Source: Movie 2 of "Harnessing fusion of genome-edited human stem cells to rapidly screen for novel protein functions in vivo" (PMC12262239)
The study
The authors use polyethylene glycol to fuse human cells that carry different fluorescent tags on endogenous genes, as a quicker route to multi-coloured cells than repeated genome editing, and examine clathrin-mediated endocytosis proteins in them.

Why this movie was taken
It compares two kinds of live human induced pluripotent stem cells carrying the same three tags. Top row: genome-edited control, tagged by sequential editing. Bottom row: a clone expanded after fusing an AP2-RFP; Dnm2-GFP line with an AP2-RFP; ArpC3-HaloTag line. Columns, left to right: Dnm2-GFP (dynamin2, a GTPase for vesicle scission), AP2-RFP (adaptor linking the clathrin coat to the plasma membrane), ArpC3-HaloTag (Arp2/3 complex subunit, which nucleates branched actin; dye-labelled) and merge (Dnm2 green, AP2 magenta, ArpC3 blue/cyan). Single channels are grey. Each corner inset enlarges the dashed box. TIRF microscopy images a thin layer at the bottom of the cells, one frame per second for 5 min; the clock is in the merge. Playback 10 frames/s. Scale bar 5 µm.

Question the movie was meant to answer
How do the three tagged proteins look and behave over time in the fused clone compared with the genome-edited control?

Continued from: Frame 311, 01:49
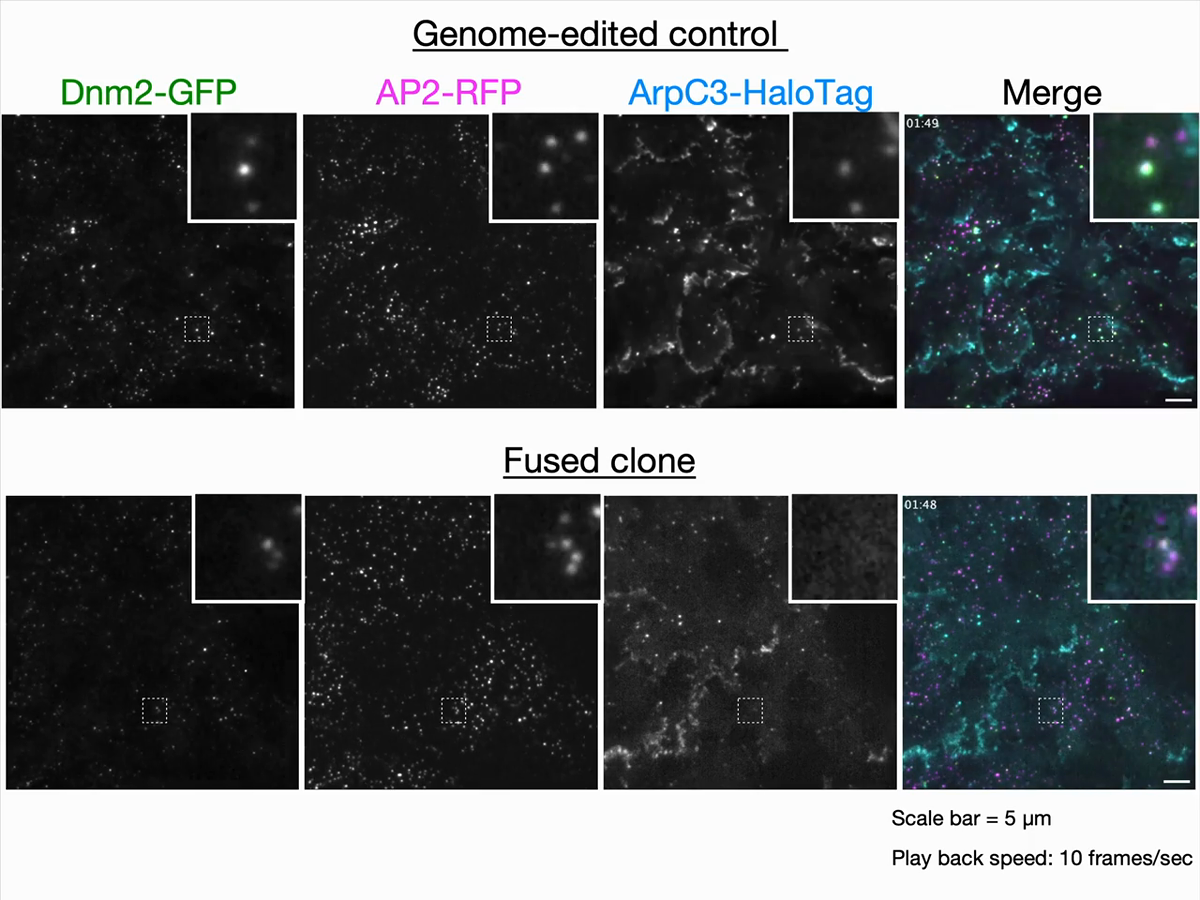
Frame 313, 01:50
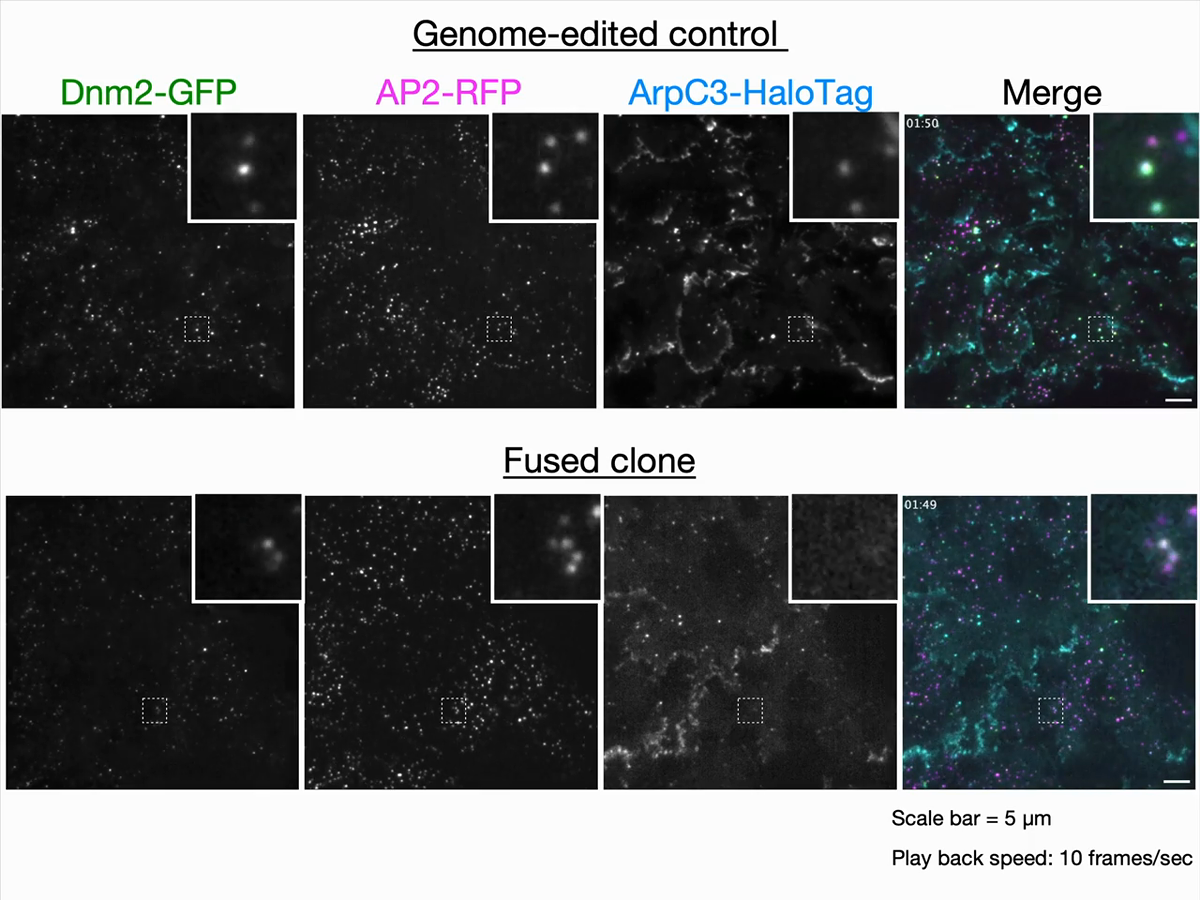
Over this one second the pits mostly hold their stages, as expected when a coat takes tens of seconds to mature. The clearest hint of progress is in the control's lower pit, where the merge shifts from Dnm2-rich toward a larger share of ArpC3. In the single channels this site already had faint Dnm2, reduced AP2 and persistent ArpC3. The merge now moves toward that same state, modestly supporting the idea that branched actin outlasts dynamin2 there, although one second of change could still be flicker and scission is not seen directly.

The control's long-lived pit keeps Dnm2, AP2 and ArpC3 together, so it remains in its late phase without having lost its coat. In the fused clone, the clustered AP2 sites persist and one keeps Dnm2 with no clear ArpC3, so it may be approaching scission, but it has not visibly left. The larger ArpC3 bands and the loop keep their shapes in both cell types.

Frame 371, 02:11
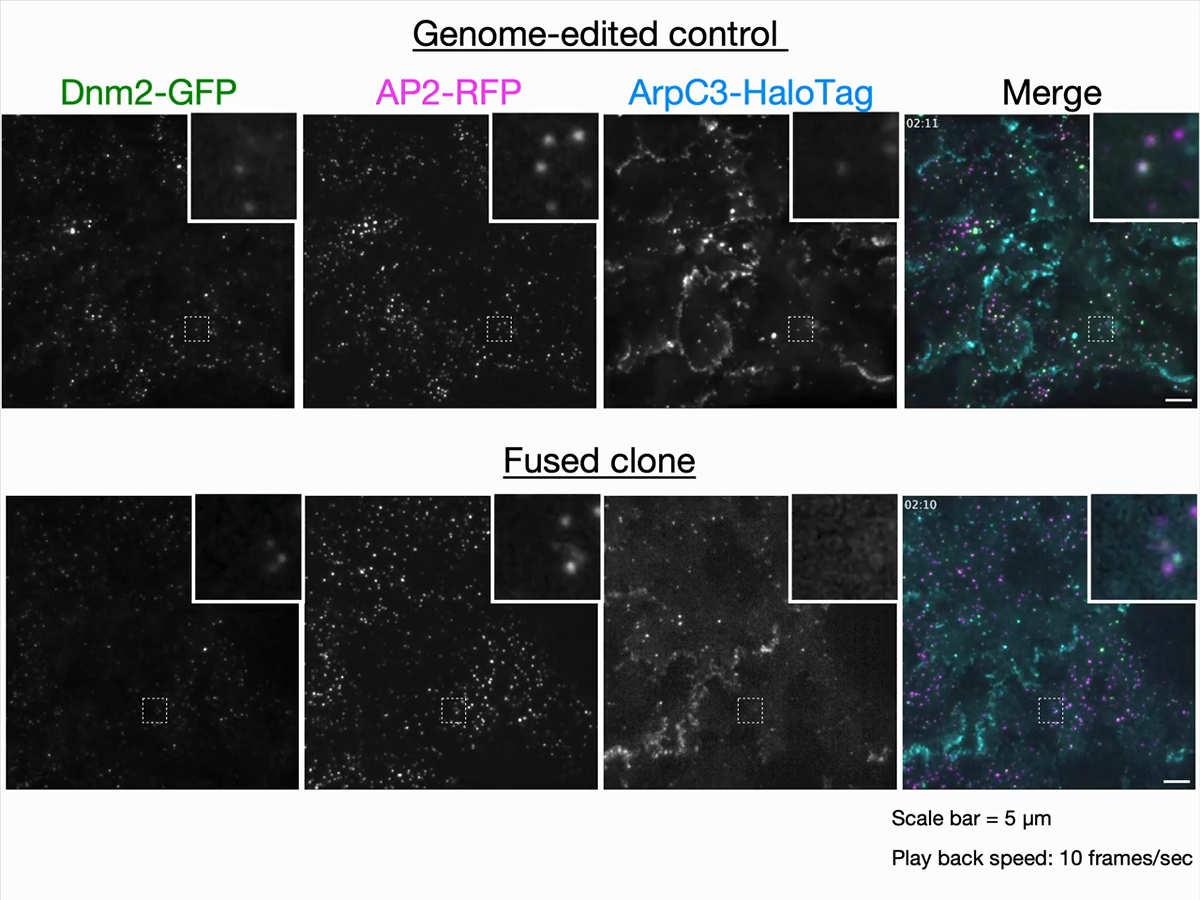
In the control, the long-lived pit finishes its late phase in sequence. Dnm2 falls first, sharply from about 01:57, while ArpC3 holds until roughly 02:04 and is almost gone by 02:11. Branched actin therefore outlasts dynamin2 here, as expected if scission releases dynamin2 and the remaining actin then disassembles. AP2 declines by about a third but stays clear, so only part of a cluster may have been internalized, or a new coat is forming; vesicle departure remains unseen. The lower pit loses its ArpC3 by about 02:00 and keeps only weak AP2.

The fused clone now shows its clearest sequence. On one inner coat a compact ArpC3 spot appears at about 01:51 and lasts to 02:07, Dnm2 builds there and peaks near 02:04–02:08, and AP2 falls by nearly half from about 01:56, leaving only haze. Arp2/3, then dynamin2, then coat loss is what internalization should look like. The adjacent coat that had gained Dnm2 earlier also loses most of its AP2 between about 01:40 and 02:00, consistent with another internalization. Another AP2 site above strengthens, probably a growing coat.

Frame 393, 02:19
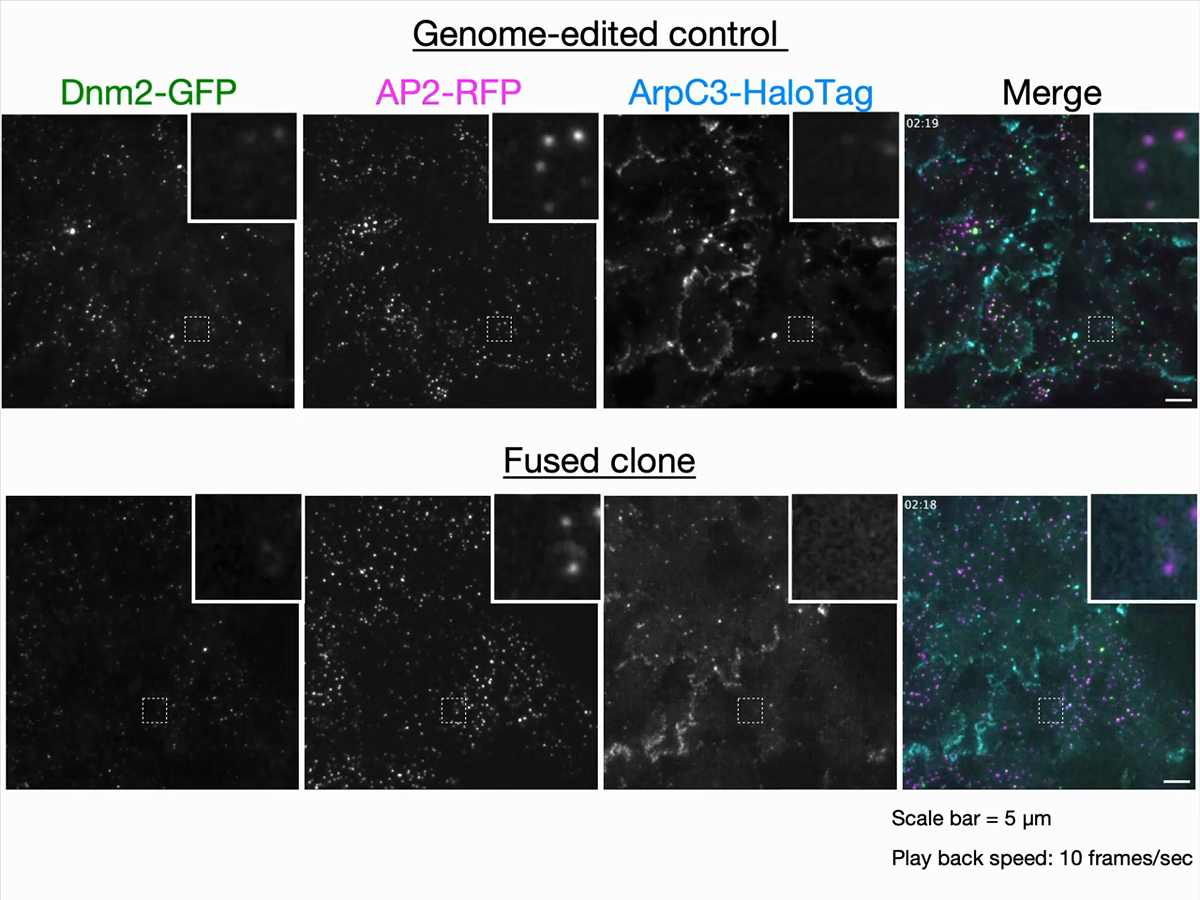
In the control, the site that finished its late phase is back to an AP2 coat alone. The last faint Dnm2 and ArpC3 fade, and its merge signal turns from mixed to AP2-dominated between about 02:14 and 02:16. The remaining AP2 is somewhat dimmer and does not grow over these eight seconds. It could therefore be a new early coat or the part of a cluster left behind, and the movie does not yet separate these. The neighbouring AP2 pair stays bright with almost no Dnm2, as coats still short of scission would.

In the fused clone, the Dnm2 on the coat that had just carried ArpC3 weakens and is essentially gone by about 02:18, and only AP2 haze marks the place while the compact sites above and below remain. Dynamin2 loss after an actin burst, with the coat already mostly gone, favours internalization over an unsuccessful visit, although the crowded cluster hides the departure. ArpC3 there is back at background, so here dynamin2 outlasted the visible branched actin. The larger ArpC3 bands remodel only slightly.

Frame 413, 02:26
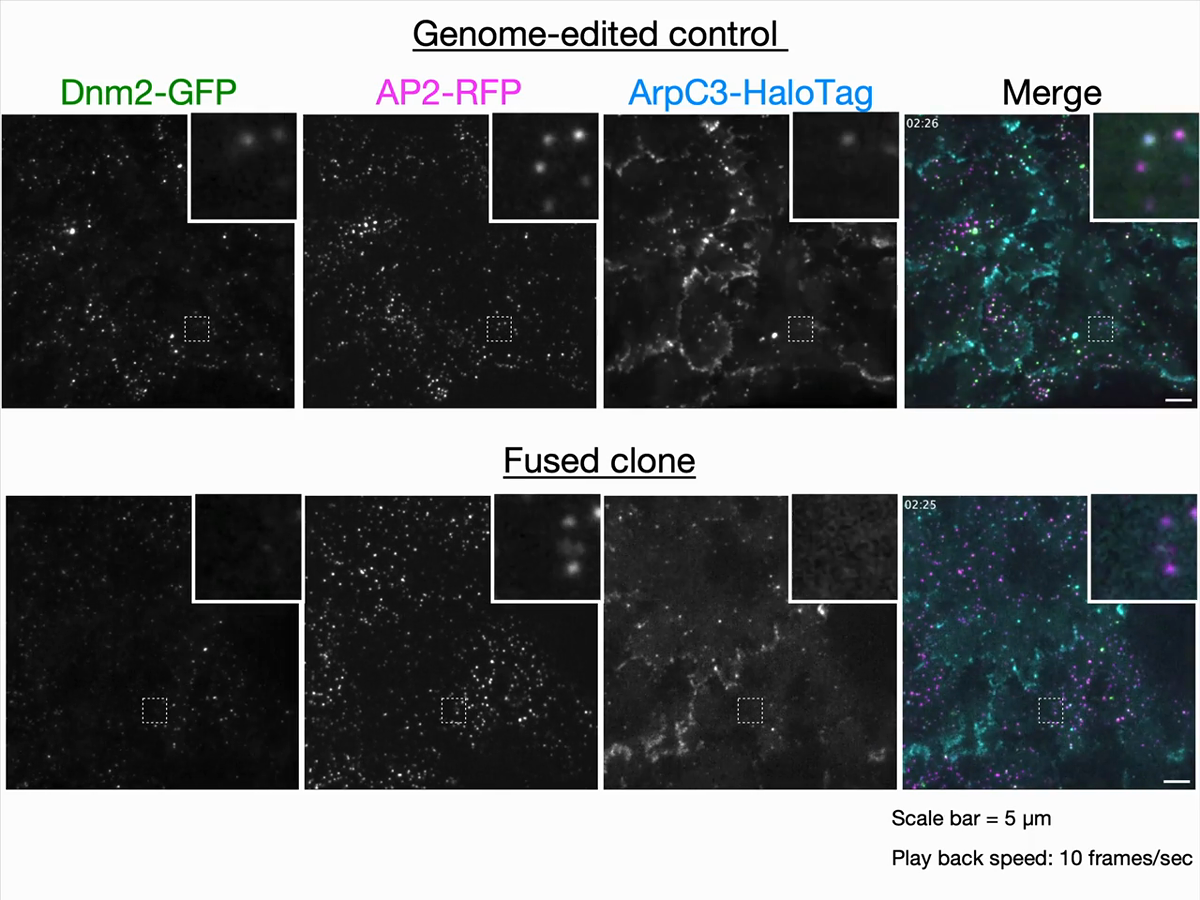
In the control, one coat of the bright AP2 pair begins its late phase. ArpC3 appears faintly there by about 02:22 and Dnm2 follows or joins within a couple of seconds, too close to order. Both are clear at 02:26, while AP2 remains but looks a little dimmer. The merge shifts from AP2-dominated to a three-protein mix. This coat has been present since the start of the movie, and it is the third in this inset seen to gain sustained dynamin2 with branched actin. Their joint arrival so far marks a late stage better than wavering Dnm2 alone. Its equally bright neighbour keeps AP2 with only faint Dnm2, so adjacent pits mature independently. Weak AP2 also appears below that neighbour, perhaps a new coat.

In the fused clone, a separate AP2 spot emerges between two inner coats where there had been only haze, probably a new pit, although slight shifts within the crowded cluster could resolve it too. No Dnm2 or ArpC3 rises there, so these coats look early. The larger ArpC3 bands hold their overall layout.

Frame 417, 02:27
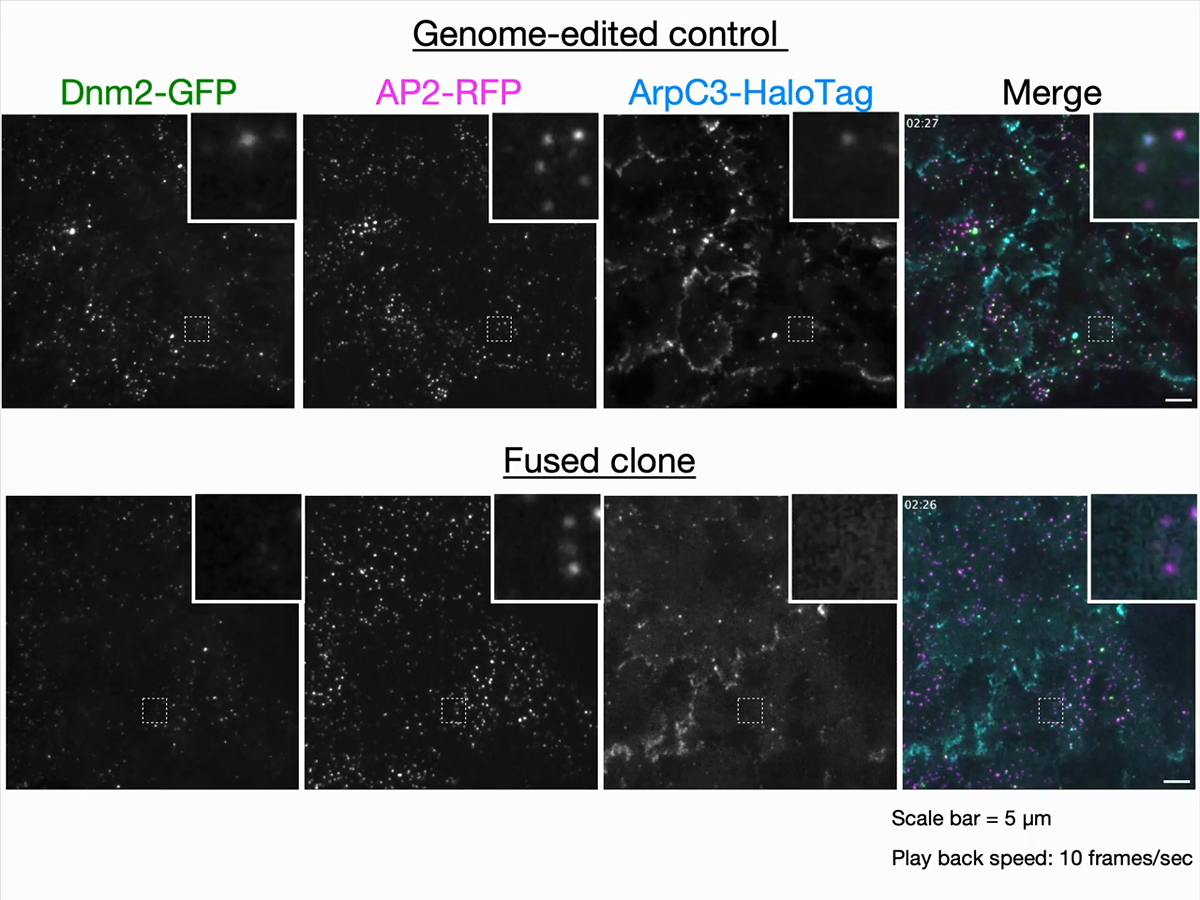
In the control, the coat that had just recruited ArpC3 continues its late phase. Dnm2 there is slightly stronger, while AP2 remains but looks dimmer than its equally bright neighbour, and ArpC3 persists as a compact spot. Rising dynamin2 on a coat with a shrinking AP2 signal fits a narrowing neck before scission. One second is too short to separate this from flicker, however, and no vesicle has visibly left. The neighbour stays AP2-rich with only faint Dnm2, so the two still mature independently. The weak AP2 spot below it persists, modestly supporting a new coat there.

In the fused clone, the inner AP2 sites remain, including the spot that recently emerged, although the uppermost looks a little weaker. None gains clear Dnm2 or ArpC3, so they still look early or stalled. The larger ArpC3 bands and the loop keep their shapes in both cell types, as expected if that network turns over more slowly than one second; the darker background in the control merge is probably display, not protein loss.

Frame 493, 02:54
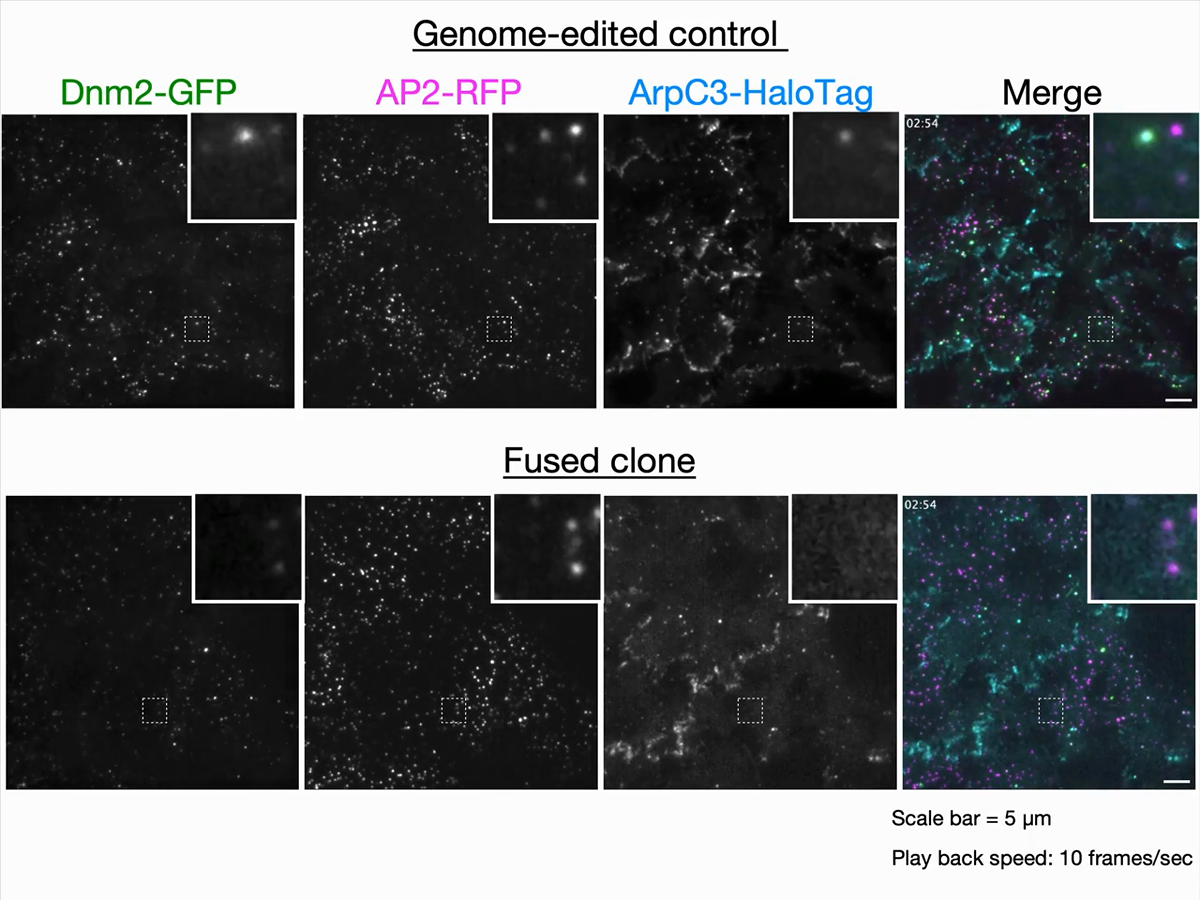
In the control, the coat that recruited ArpC3 and Dnm2 stays in its late phase for this whole interval instead of being internalized. ArpC3 persists, Dnm2 keeps rising, and AP2 is still clear at 02:54. With about 30 s of joint signal, this may be a slow or stalled neck, or a cluster firing in turn; joint arrival need not lead to prompt scission. From other work in related stem cells, ArpC3 lasts about 25 s on average at these sites (PMC12956820), so it is not extreme.

Its bright neighbour stays AP2-dominated, and the new coat below strengthens. The AP2 left where the long-lived pit finished fades away by about 02:36 without a second Dnm2 or ArpC3 burst, so it was a remnant rather than a productive new coat. Just outside the box, a large ArpC3 patch that had briefly gathered Dnm2 fades. It carries no AP2, so it is probably not a clathrin pit.

In the fused clone, the AP2 coats persist and the lowest brightens, but Dnm2 only wavers faintly and ArpC3 stays at background, so they remain early or stalled. AP2 puncta across the clone are now about half again as bright as at the start, so one coat's brightening is partly a field-wide trend. The larger ArpC3 bands remodel in both cell types.

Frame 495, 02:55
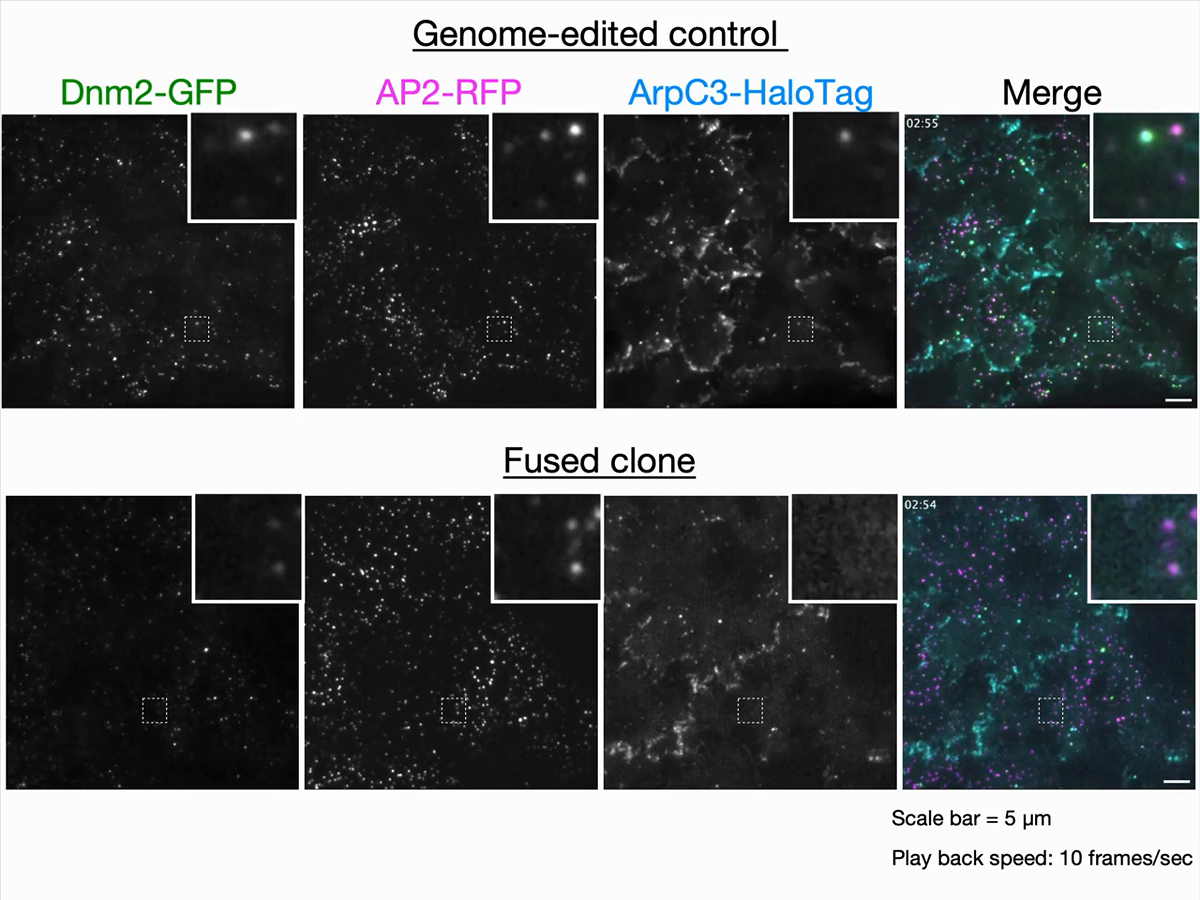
In the control, the slow three-protein pit is still held in its late phase. It keeps strong Dnm2, a clear AP2 coat and a compact ArpC3 spot, with no sudden Dnm2 loss to suggest scission in this second. This adds slightly to the case for a slow or stalled neck, or a cluster firing in turn, but cannot separate them. Its bright neighbour stays AP2-dominated with only faint Dnm2, and the newer coat below it keeps its AP2, so the adjacent pits remain at different stages. Weaker AP2 spots elsewhere in the inset change no more than flicker.

The fused clone shows AP2 coats with faint Dnm2 and no ArpC3 above background, still early or stalled. Its merge clock still reads 02:54, so the lack of change there says little. The larger ArpC3 bands hold their shapes in both cell types; the overall wash in the control merge is probably display, not Dnm2 spreading.

